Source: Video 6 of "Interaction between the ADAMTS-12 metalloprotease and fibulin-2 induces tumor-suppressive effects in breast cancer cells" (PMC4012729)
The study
The authors make human breast cancer cell lines that stably produce fibulin-2, ADAMTS-12, both or neither (empty vector), and compare their invasion, migration, mammosphere formation and tumour growth in mice.

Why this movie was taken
It is one condition of the migration test, run with the Radius 24-well kit, in which cells surround a cell-free area. Here MCF-7 cells, a poorly invasive line, produce exogenous fibulin-2 only, in a well coated with type-I collagen. Companion movies show the other cell types and uncoated wells. Single-panel greyscale time-lapse; no fluorescent marker is mentioned. MCF-7 migration was scored at 24 h as covered area, but the frame interval and exact movie length are not given. No clock or scale bar is visible in the frames supplied.

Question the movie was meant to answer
How do MCF-7 cells producing fibulin-2 behave around a cell-free area on type-I collagen, and how much of it, if any, do they cover over time?

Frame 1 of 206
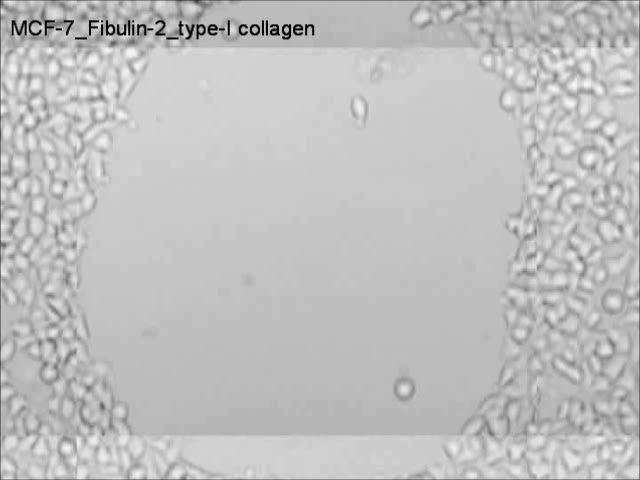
MCF-7 cells, a luminal breast cancer line, surround a bare area of type-I collagen that they can now enter. In other work these cells keep E-cadherin junctions and tend to move as cohesive sheets: edge cells push out actin-driven lamellipodia, grip collagen largely through integrins such as α2β1, and pull on neighbours behind them. The Radius gel spot keeps cells off the surface and is then dissolved, so the edge is freed without the crushed cells of a scratch. MCF-7 cells do not normally express fibulin-2 [PMC5355132]; here they make it exogenously. This secreted glycoprotein links matrix components and could alter adhesion, but the cells lack added ADAMTS-12. The test is whether they cover the collagen; the fibulin-2 effect itself can only be judged against the companion movies.

At this point the population is crowded and nearly confluent on both flanks and along the lower rim, with a few small openings; the middle of the upper rim still lies outside the view. Most cells are compact, rounded or polygonal, and phase-bright cell bodies suggest they are still thick and incompletely spread. Some rim cells lie stretched along the boundary, probably reflecting the former gel edge, and only a few short projections enter the gap; broad lamellipodia are not evident at this resolution. Two isolated cells sit inside, one round and one slightly elongated, probably stragglers from seeding rather than migrants.

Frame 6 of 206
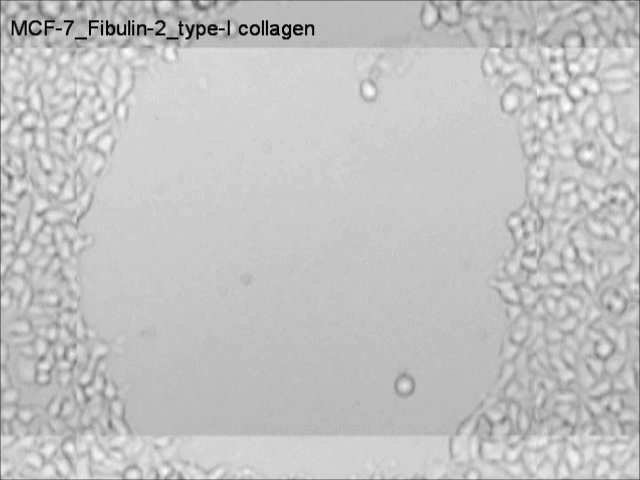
The rim cells are active but have not yet moved as a front: they rearrange and change shape while the collagen disc stays about as wide as before. On one flank, the edge bunches into small clumps and a pointed protrusion extends about a cell width into the gap. Elsewhere the boundary stays smooth or pulls back slightly, as where a stretched edge cell near the top draws in. Behind the rim, cells reshape and exchange position without a shared inward flow. This suggests that edge cells are probing the collagen, probably with actin-driven protrusions, while adhesion to neighbours holds them back; cell-matrix grip may also still be maturing.

The upper isolated cell shortens from an elongated to a rounded shape and shifts about a cell length away from the centre. I called both isolated cells probable stragglers; this one seems able to crawl, although loose drift is possible. The lower one stays round and in place, so it has not visibly spread.

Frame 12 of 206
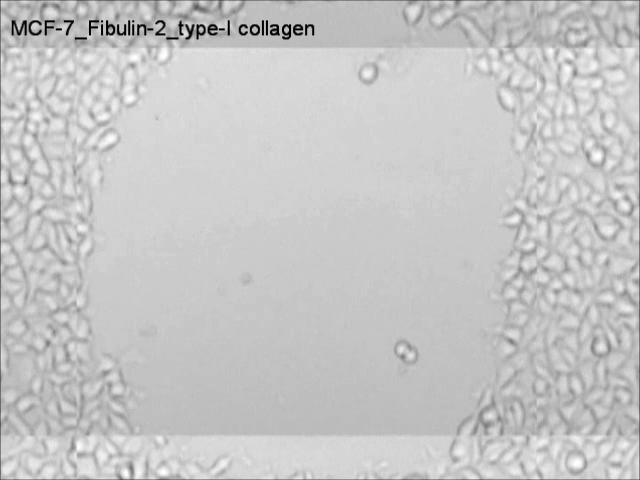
The lower isolated cell divides: its single round body becomes two smaller, touching daughters about midway through the interval, with no second cell approaching to explain the pair. It was therefore probably already rounded for mitosis, which corrects my reading of it as merely unspread. The daughters stay round and joined while the pair turns and shifts a little, so they probably have little grip on the collagen yet. A round cell within the nearby sheet also becomes a doublet, probably another division. Proliferation can therefore add cells to any later coverage, alongside migration.

The upper isolated cell briefly elongates, then rounds up and stays round as it shifts further outward. It may be entering mitosis or losing adhesion; it has not split.

The front remains nearly stalled. The pointed protrusion noted earlier withdraws almost at once, while other rim cells send out short projections and bulge slightly inward, gaining a fraction of a cell width in places. This fits probing without sustained traction, still short of collective advance.

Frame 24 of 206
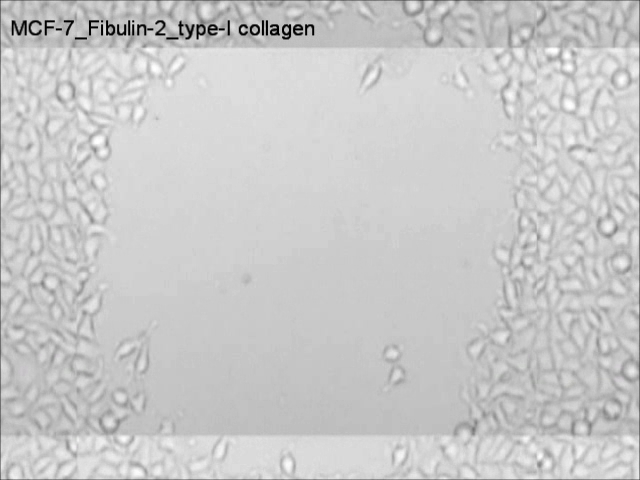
The rim now gains ground, but as loosely connected cells and small clusters rather than a smooth sheet. On the lower left flank, several edge cells elongate and point into the gap, and by the end a small pointed group stands one to two cell lengths ahead of its neighbours. The lower rim sends out three separate cells, one cell leaves the rim near the upper right, and a string of loosely joined cells brings the upper rim into view from above, about two cell widths further in. The side flanks gain about a cell width at most, and most of the collagen stays bare. Traction is probably beginning to outpull cell-cell adhesion locally.

The lower daughters elongate together, then separate into two cells, one of them tapered, so they are now gripping the collagen. The upper isolated cell repeatedly sends out extensions and ends as a spindle without dividing, which makes my mitosis or lost-adhesion reading unlikely; it probably rounded only temporarily.

On the upper left rim, a cell rounds up and becomes a doublet, as does another on the upper right rim, so division is still adding cells while the edge loosens.

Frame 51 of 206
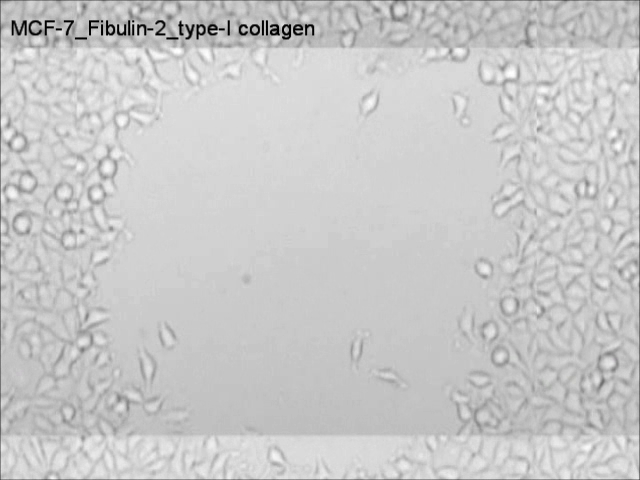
The rim is advancing slowly and unevenly, most clearly along the upper rim, where edge cells and small clusters come down about two cell widths and fill in the upper left corner. Along the rest of the left flank, cells repeatedly send pointed protrusions onto the collagen, but gain at most about a cell width; the right flank changes little. Gripping and pulling are evident, but probably remain poorly coordinated between neighbours, so about three-quarters of the collagen first in view stays bare.

At the lower left, two cells from the pointed group detach and reach bare collagen as separate tapered cells, supporting local escape from cell-cell adhesion. The separated lower daughters and the upper isolated cell keep changing shape but travel only a cell length or two, so they are motile without strong directional persistence.

Division continues: the doublet on the upper left rim flattens back into the sheet, and a round cell behind it splits. Many left-flank cells, and several on the lower right rim, are rounded by the end, probably for mitosis, though not all have been seen dividing. Mitotic rounding may briefly interrupt traction while adding cells.

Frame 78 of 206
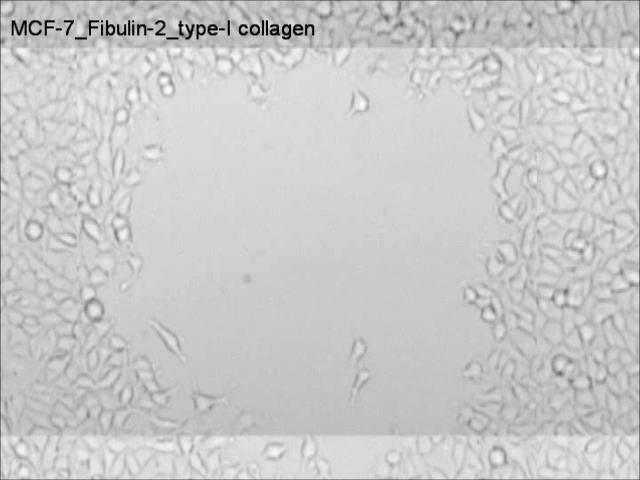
The sheet completes a burst of division, then resumes its slow, ragged advance. Most of the rounded left-flank cells split into smaller pairs early in the interval, confirming mitosis, and their daughters soon flatten into the sheet. That edge had pointed protrusions even while many of its cells were round, yet it gains only about half a cell width while the pairs flatten and about a full cell width afterwards. This is as expected if respreading rebuilds the adhesions and actin needed for traction. Later, further cells round up on the upper left rim, and at least one becomes a doublet there. Division thus supplies cells while crawling places them on collagen.

The right flank gains less than the left, with a small cluster bulging inward. One upper left cell detaches and remains just ahead of the rim, while the separated upper right cell appears to rejoin its neighbours, so escape seems reversible, probably through renewed cell-cell adhesion. The lower daughters likewise come back nearly end to end. The upper isolated cell keeps changing shape with little net travel, and most of the collagen remains bare.

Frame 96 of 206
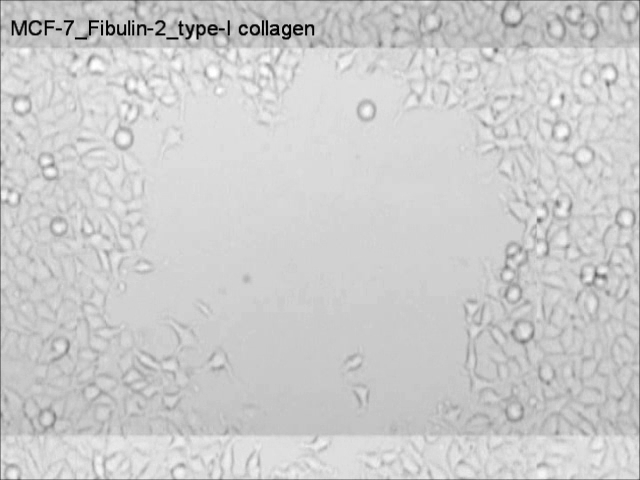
Division is conspicuous in the right-hand sheet, and part of that flank loses a little ground. Round cells and doublets multiply there, and one rounded cell on the mid-right rim splits into a pair that stays round for much of the interval. The edge around and just above it draws back about a cell width after a brief forked protrusion fails to hold. In other cells, entry into mitosis takes apart focal adhesions [PMC9106588], so rounding here may weaken local traction, although contraction of the sheet could also pull the edge back.

Rounding does not always stop an edge, however. The left flank carries nearly as many round cells at its rim, yet after a pause it gains about a cell width, and cells at the top left and top right push into the gap. On the left, the large round rim cell divides early and its daughters flatten, yet a bare notch remains there. A pale, thin body, probably a very flat cell or a shed fragment, moves inward ahead of this flank.

The upper isolated cell retracts its extensions and becomes fully spherical, probably entering mitosis, though it rounded earlier without dividing. The lower daughters stay close together, and most collagen remains bare.

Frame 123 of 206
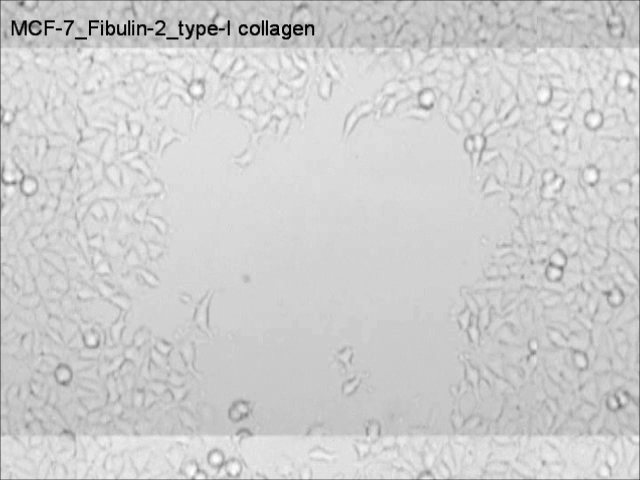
The sheet recovers from the division burst and advances from more of its rim, fastest at the top, where the upper rim comes down two to three cell widths in places. Along the mid-right flank, the rounded cells and doublets flatten early, and the edge below the remaining notch then regains about a cell width or more. This fits the reading that mitotic rounding had weakened traction and that daughters rebuild their grip on collagen as they respread. A cell on the upper right rim later rounds and splits, so division continues at the front.

The upper isolated cell divides early, confirming that its last rounding was mitotic. Its daughters stay paired and rounded for much of the interval, then elongate beside the incoming upper rim and appear to join it, probably through new cell-cell contacts. Outlying cells can thus seed coverage that the sheet absorbs.

The left front gains about a cell width and its notch becomes shallower. Single rim cells at the top and lower left briefly open broad, thin, curved margins, probably lamellipodia. One spindle cell stays ahead of the left flank; the lower daughters travel little. About half of the collagen first in view is still bare.

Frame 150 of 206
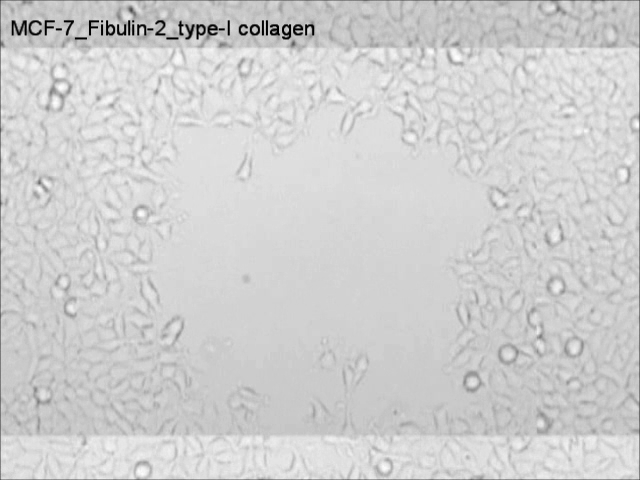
The sheet is now closing the gap largely by filling its concave bays. Edge cells bridge the deep inlet at the top, leaving a small bare pocket behind them, while the bay at the upper left straightens to a nearly level edge and the lower left notch fills. The left flank that bulges into the gap gains less than half a cell width. In other epithelia, bays likewise fill first while bulging stretches wait, as an actin cable under tension pulls them unequally [PMC4510701]; single-cell crawling and division could give the same result here.

The spindle cell ahead of the left flank drifts back toward the rim, so escape again looks reversible. On the right, the divided rim pair flattens quickly and the edge below the notch gains about a cell width. A neighbour repeatedly stretches into that notch and withdraws, so its grip there is probably unstable.

A cell from the lower rim climbs beside the lower daughters, rounds up and divides. Its progeny stay round for a few frames, then elongate, about as soon as the first lower pair did and sooner than the upper isolated pair. Respreading time thus varies between pairs. The centre remains bare.

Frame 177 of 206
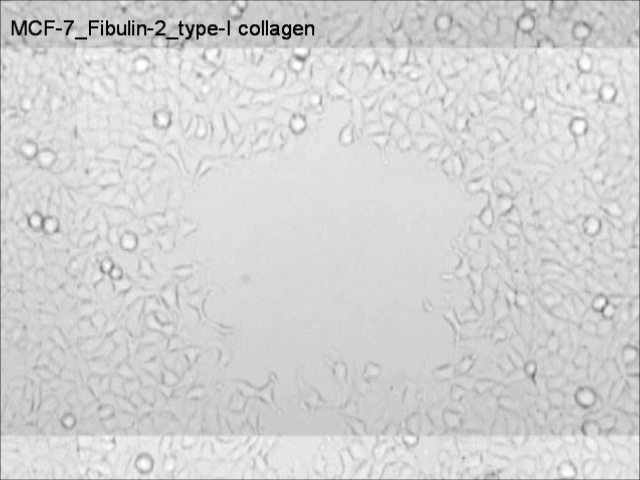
The sheet now makes its largest gain, covering more than a quarter of the collagen that was still bare. The left flank, which had gained little, becomes one of the faster parts: its lower half moves in about two to three cell widths, with several edge cells spreading broad, thin, curved margins onto the collagen. These are probably lamellipodia, earlier seen on only a few single rim cells and now spread along this edge.

A tapered cell hanging from the upper left rim detaches, turns sideways and broadens; the advancing corner then reaches it and takes it in. The lower rim comes up about two cell widths, and the outlying lower cells become nearly continuous with it, again showing absorption of scattered cells. The top bay largely fills, leaving a narrow inlet, while the mid-right edge gains only about a cell width.

Division stays frequent, but many round cells now sit behind the rim. One in the left sheet splits and flattens while that flank advances, so mitosis probably hinders the front mainly when edge cells round up. The centre remains bare.

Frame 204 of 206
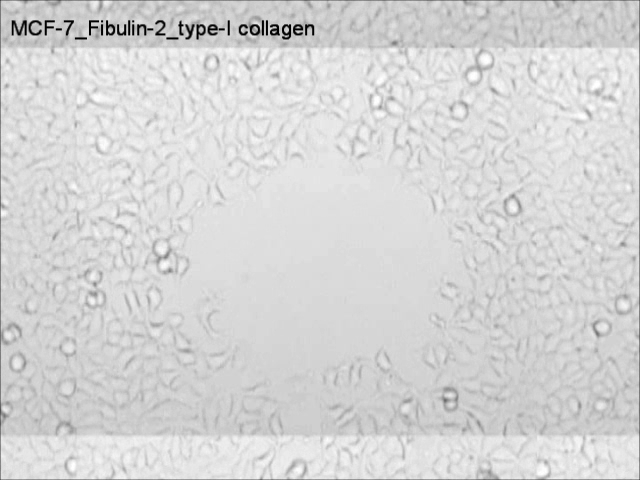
The sheet continues to fill its concave corners, leaving the bare collagen smaller and rounder but still open just before the movie ends. The last top inlet closes, and the edge gains about one to two cell widths at both upper corners. This supports bay filling, although neither edge tension nor an actin cable can be identified here.

The lower left flank, fast in the previous interval, now stalls or draws back slightly despite a broad curved margin, so its lamellipodia-like spreading has not sustained traction. Higher on that flank, a spindle cell moves ahead, then is back beside the rim as a large rounded edge cell becomes a doublet; that stretch gains almost nothing. On the right, rounded rim cells form pairs and flatten, and that edge, shallow notch included, still gains about a cell width, so division at the rim does not by itself stop it.

These MCF-7 cells therefore cover the collagen only partially, about three-quarters of what was bare in view at the start, through intermittent crawling, reversible detachment and continuing division. Fibulin-2's contribution cannot be separated from this condition alone.

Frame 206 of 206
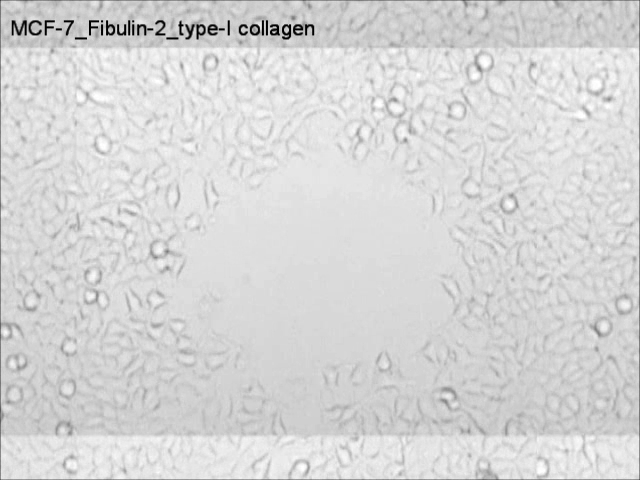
The sheet ends with the collagen gap still open, and its boundary barely changes over this short interval while single cells keep changing shape. On the lower left flank, the cell with the broad curved margin loses its clear outline, leaving only a faint granular patch ahead of the rim. It has either pulled back or flattened too thin to show contrast here, so I cannot confirm that its spreading failed. On the mid-right rim, a short inward projection withdraws and its neighbour elongates, again suggesting unstable grip.

Division continues to the end: a round cell deep in the left sheet becomes a doublet, and others round up nearby and near the upper right rim. In the left rim pair, the lower cell starts to flatten while the upper stays round, so sister cells probably rebuild adhesion at different rates. Coverage of this collagen therefore remains partial, with the cells still motile and proliferating.

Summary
These MCF-7 cells cover collagen through intermittent edge crawling, cell spreading and division, held together by contacts that loosen and re-form. No clock is visible, so times are frame numbers. The rim probes but gains little through about frame 12, while an isolated cell divides. By frame 24, pointed cells and small clusters gain ground and the upper rim enters the view, probably as traction locally exceeds cell-cell adhesion. Rounded left-flank cells divide and flatten, and that edge then gains more (frames 51–78). Rounding and division on the right accompany a small local retreat (78–96), and the edge recovers as daughters flatten while the upper rim advances fastest (96–123). Isolated cells also divide, and most later join the incoming rim. The sheet then fills its concave bays (123–204), with its largest gain, and broad, probably lamellipodial margins along the left, by frame 177. By frame 206 a rounded central gap remains, and the sheet behind stays nearly confluent and flatter than at the start, so spreading probably contributes to coverage.

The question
The cells advance as a loose, ragged sheet, with reversible detachment and continued division, and do not close the gap. Of the collagen bare in view at frame 1, they cover about 15% by frame 24, 25% by 51, 38% by 96, 56% by 150 and 73% by the end. The gap first runs past the top of the view, so total coverage is less certain. Without a frame interval, neither speed nor coverage at 24 h can be given, and migration cannot be fully separated from division and spreading. Near the same frame in the companion movies on collagen, empty-vector cells cover about 87%, cells with ADAMTS-12 alone about 99%, and cells with both proteins about 65%; fibulin-2 cells on uncoated plastic cover about 57%. Collagen thus appears to help and fibulin-2 to slow coverage modestly. This is one well per condition, and the empty-vector gap began smaller: expressed as mean inward advance, the two differ by only about 15%.

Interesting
First, edges carrying more round cells tend to advance less at that moment. The link is weak but stronger than expected by chance, and some edges advance while their cells divide. Mitosis may briefly remove traction, or a rounding cell may simply make the edge look further back. My confidence is modest for the association and low for the cause. Label nuclei and adhesions, block division, and use traction force microscopy.

Second, the rim closes unequally: the upper rim advances about ten cell widths or more, the left and lower rims about six to eight, and the right only about four to five, leaving a gap wider than tall. I am fairly confident of the asymmetry. Local cell density, residual gel or collagen alignment could explain it. Image collagen, map density and repeat with rotated wells.

Third, from about frame 123 bays fill while stretches bulging into the gap wait. In other epithelia this pattern comes from curvature, with an actin cable under tension [PMC4510701], but crawling and division could also produce it. My confidence in the mechanism is low. Image actin and myosin at the rim, cut it by laser, and use gaps of set shape.

